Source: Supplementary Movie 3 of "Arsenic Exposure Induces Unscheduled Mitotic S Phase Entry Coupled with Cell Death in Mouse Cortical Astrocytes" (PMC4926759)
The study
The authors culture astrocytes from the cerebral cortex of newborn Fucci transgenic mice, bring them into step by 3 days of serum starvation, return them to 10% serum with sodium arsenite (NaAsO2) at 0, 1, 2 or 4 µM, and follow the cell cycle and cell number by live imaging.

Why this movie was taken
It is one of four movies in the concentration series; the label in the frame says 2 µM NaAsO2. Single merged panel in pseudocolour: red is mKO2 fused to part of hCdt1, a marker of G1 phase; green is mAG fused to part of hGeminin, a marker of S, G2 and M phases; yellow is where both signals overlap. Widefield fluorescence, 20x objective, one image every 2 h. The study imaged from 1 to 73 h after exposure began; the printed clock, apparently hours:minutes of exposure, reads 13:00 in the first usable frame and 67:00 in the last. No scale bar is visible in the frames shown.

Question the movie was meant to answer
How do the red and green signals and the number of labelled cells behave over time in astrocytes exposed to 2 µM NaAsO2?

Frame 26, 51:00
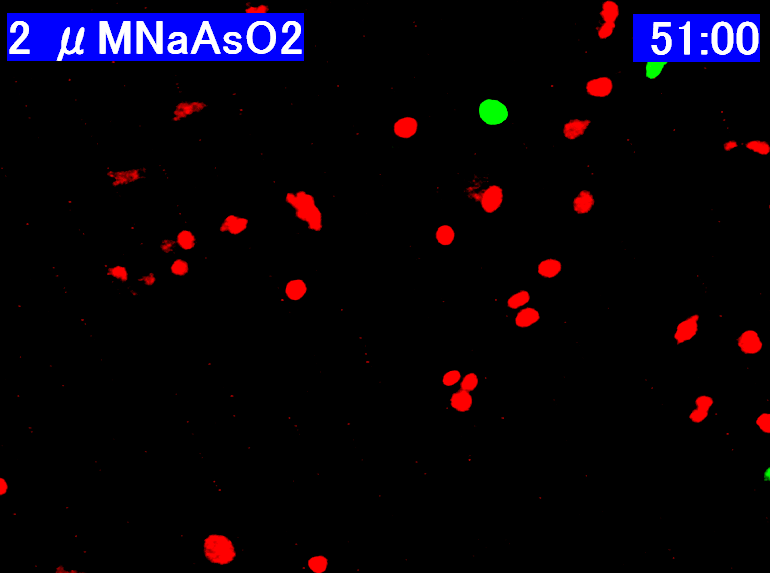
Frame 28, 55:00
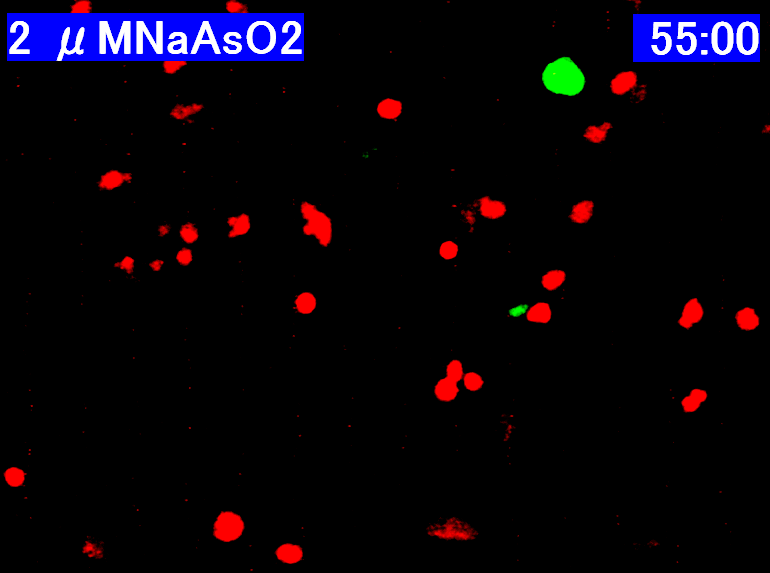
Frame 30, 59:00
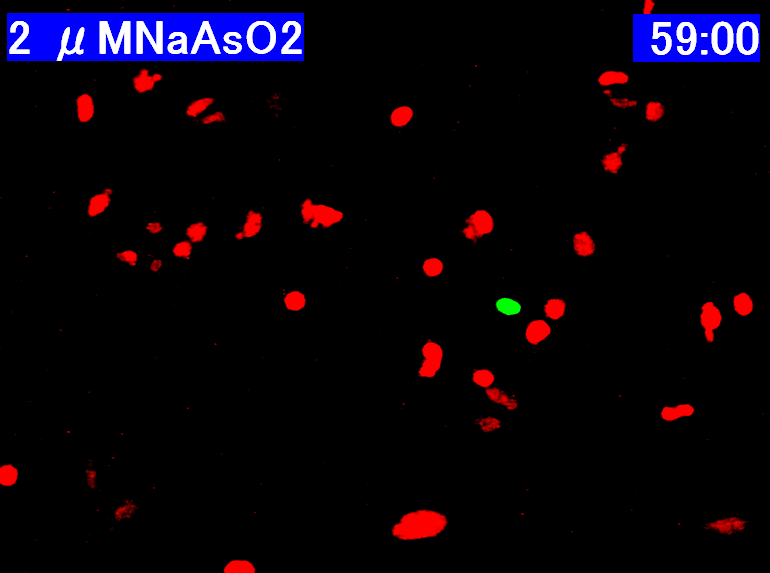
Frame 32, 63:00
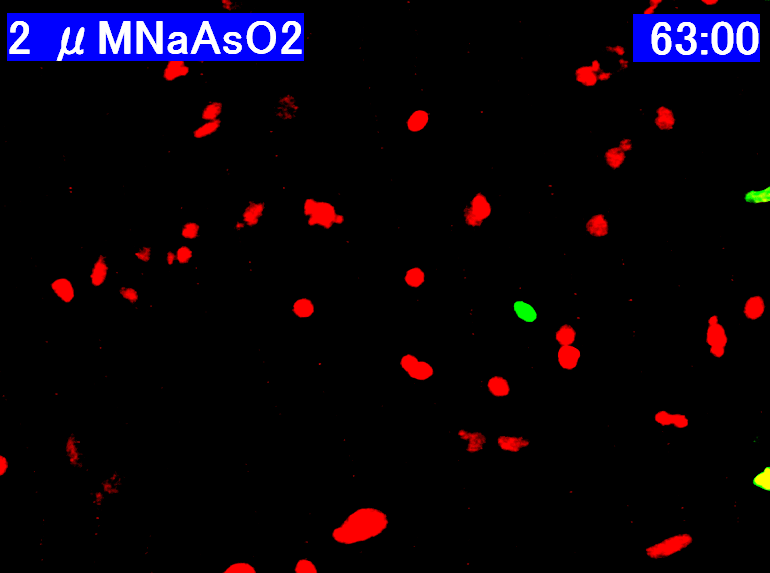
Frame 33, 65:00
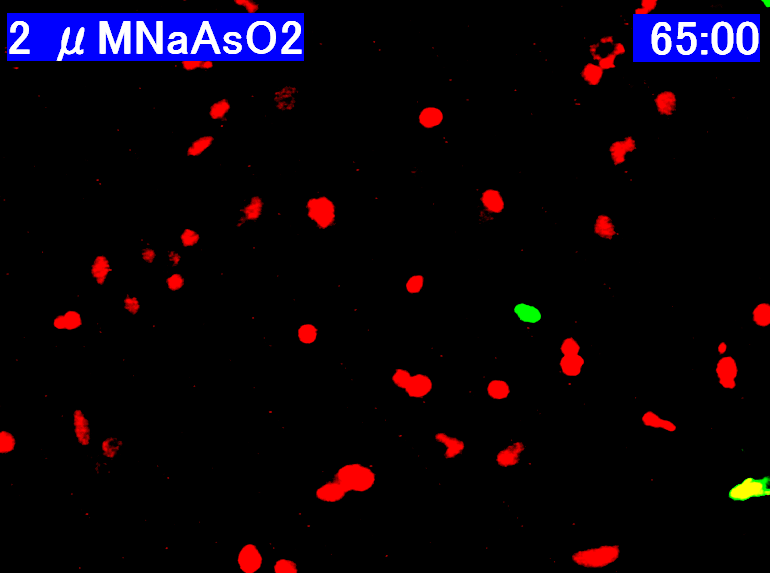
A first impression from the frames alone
A giant G1 nucleus forms where hGeminin was lost, then becomes lobed. Seen: a faint, ragged hGeminin nucleus at 49 h is dark at 51 h. Broad, weak hCdt1 returns nearby at 53 h, fills to one nucleus about three times the typical area by 57-61 h, migrates inward, and is two unequal lobes at 65-67 h with no hGeminin. The hCdt1 body is continuous from 53 h; its link to the hGeminin nucleus rests on position. Inference: this may be a tetraploid G1 cell after mitotic failure, whose lobing reflects failed chromosome segregation or multinucleation. Flattening of a spread nucleus, or overlap with a second cell at the end, could also explain it. hCdt1 returned in about 2-4 h, sooner than the 8-10 h of the untreated dividing cell, which would fit exit without a normal mitosis.

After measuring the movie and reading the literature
One oversized, later lobed nucleus of unknown origin
In one arsenic-treated field a very large G1-phase nucleus appears about four hours after a faint dividing-phase signal nearby and later becomes two-lobed, but the movie cannot tell a normal division with a second daughter from a failed one, and a similar single large nucleus follows a division without arsenic.

One nucleus in one movie is the whole sample, and the decisive tests (DNA content, membranes, bright field) are not available. What is seen is solid. A faint hGeminin patch is present near the lower edge at 49 h only. hCdt1 is first detected about 17 px away at 53 h and fills to 1195-1288 px, 3.4-3.7 times the median red nucleus. From 65 h it is lobed and it persists to 73 h with constant area, which argues against a second cell arriving, though two nuclei overlapping from the start remain possible.

The inference of failed mitosis cannot be decided. Its timing argument fails: four untreated events regain hCdt1 after about 4, 6, 8 and 10 h, so 4 h equals the shortest. Its premise of a lone product is doubtful, because a second patch is first detected in the same frame, about 126 px away, and a second large nucleus follows. I favour two daughters, at about 40%. Against that, the separation exceeds both control pairs I could assign (about 100 and 44 px), the companion must move 64-83 px per 2 h when the 95th percentile is 46 px, and the green patch lies much nearer the giant than the midpoint.

The control also cuts both ways. One untreated cell holds a dark central plate from 49 to 53 h and is followed by a single visible red nucleus of about 700 px that leaves the field. So a single enlarged product after mitosis can occur, but it then needs no arsenic. Nuclear area is a weak proxy for ploidy: a red nucleus in the 4 µM movie ranges from about 820 to 1150 px with no green seen while tracked, and Figure 2 shows an oversized red nucleus without arsenic.

A synchronous pair of nuclei nearby (19-47 h) could be a binucleate cell, but it lies about 117 px from the midpoint of the later patches. A route from binucleate cells to large single nuclei is known in Fucci osteoclast precursors (PMC4751386), and astrocyte cytokinesis failure in injured rat brain (PMC7158149).

In the passages read, the paper reports nothing on nuclear size or ploidy. Figures 2 to 6 were opened; Figure 3 appears to crop this cell out, and Figure 4 gives only population ratios. The authors' unshown bright-field frames from 47 to 55 h could settle whether one or two cells left division. Until then this is a real but ambiguous single case of low interest.

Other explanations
A. Mitotic failure or slippage giving one tetraploid nucleus (first reader), about 25%. FOR: size, lobing, nearness to the green patch; one control cell with a dark central plate for three frames (49-53 h) is followed by only one visible red nucleus, about 705 px hull at 59 h, leaving through the top, so single large products do occur. AGAINST: second patch in the same frame; timing is not diagnostic; large area need not mean tetraploid. If true, the control event shows it is not specific to arsenic.
B. Binucleate mother dividing into two enlarged daughters, about 10%. FOR: a pair of nuclei appears at 19-21 h, stays adjacent to 47 h, turns green together at 33-35 h and is gone at 49 h. AGAINST: at 47 h it is at (626,485), about 155 px from the green patch and about 117 px from the midpoint of the later patches; it may be two synchronous sisters; small red patches near (505,430) are candidate products too.
C. Unrelated cell entering from below, or giant and green patch belonging to different cells, about 17%. FOR: edge position, dark frame. AGAINST: red fills nearly in place over 53-59 h.
D. Two overlapping nuclei partly separating, about 8%. FOR: two lobes, saturated interior. AGAINST: smooth single outline at 59-63 h; constant area disfavours a new arrival.
E. Display thresholding: explains ragged onset and some area inflation, not the persistent object.

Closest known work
Nearest opened: PMC4751386 (passages). Fucci-mouse osteoclast precursors form binucleate cells by incomplete cytokinesis, some of which later divide into mononucleated polyploid cells. Same: Fucci time-lapse of primary mouse cells and a route to large G1 nuclei. Differs: RANKL, monocytes, ploidy measured.
PMC7158149 (opened, passages): reactive astrocytes in injured rat brain undergo mitosis without cytokinesis, giving binucleate and polyploid survivors. Same cell type and proposed outcome; differs in tissue, injury, no Fucci or arsenic.
PMC6274067 (search result only): review of tetraploid fate after mitotic slippage.
Left as new: only that one such large, lobed nucleus is visible in an arsenic-exposed astrocyte movie. Arsenite searches returned no direct match, which is weak evidence because only titles and abstracts were searched.

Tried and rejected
Automatic daughter assignment for green-loss events gave several candidates or none per event, so control pairs were assigned by eye and are few. The size trace meant for the single control product followed a neighbouring sister instead, so its size rests on one 59 h hull value and on images. Interior intensity cannot reveal a nuclear boundary: over 93% saturated from 59 h. Stage jump rejected: drift at most 6 px. Earlier wording that untreated sisters behave similarly was too strong and is withdrawn. Micrometre sizes not given: Fig 3 bar and the quoted region area disagree. No dose effect claimed: one field per dose.

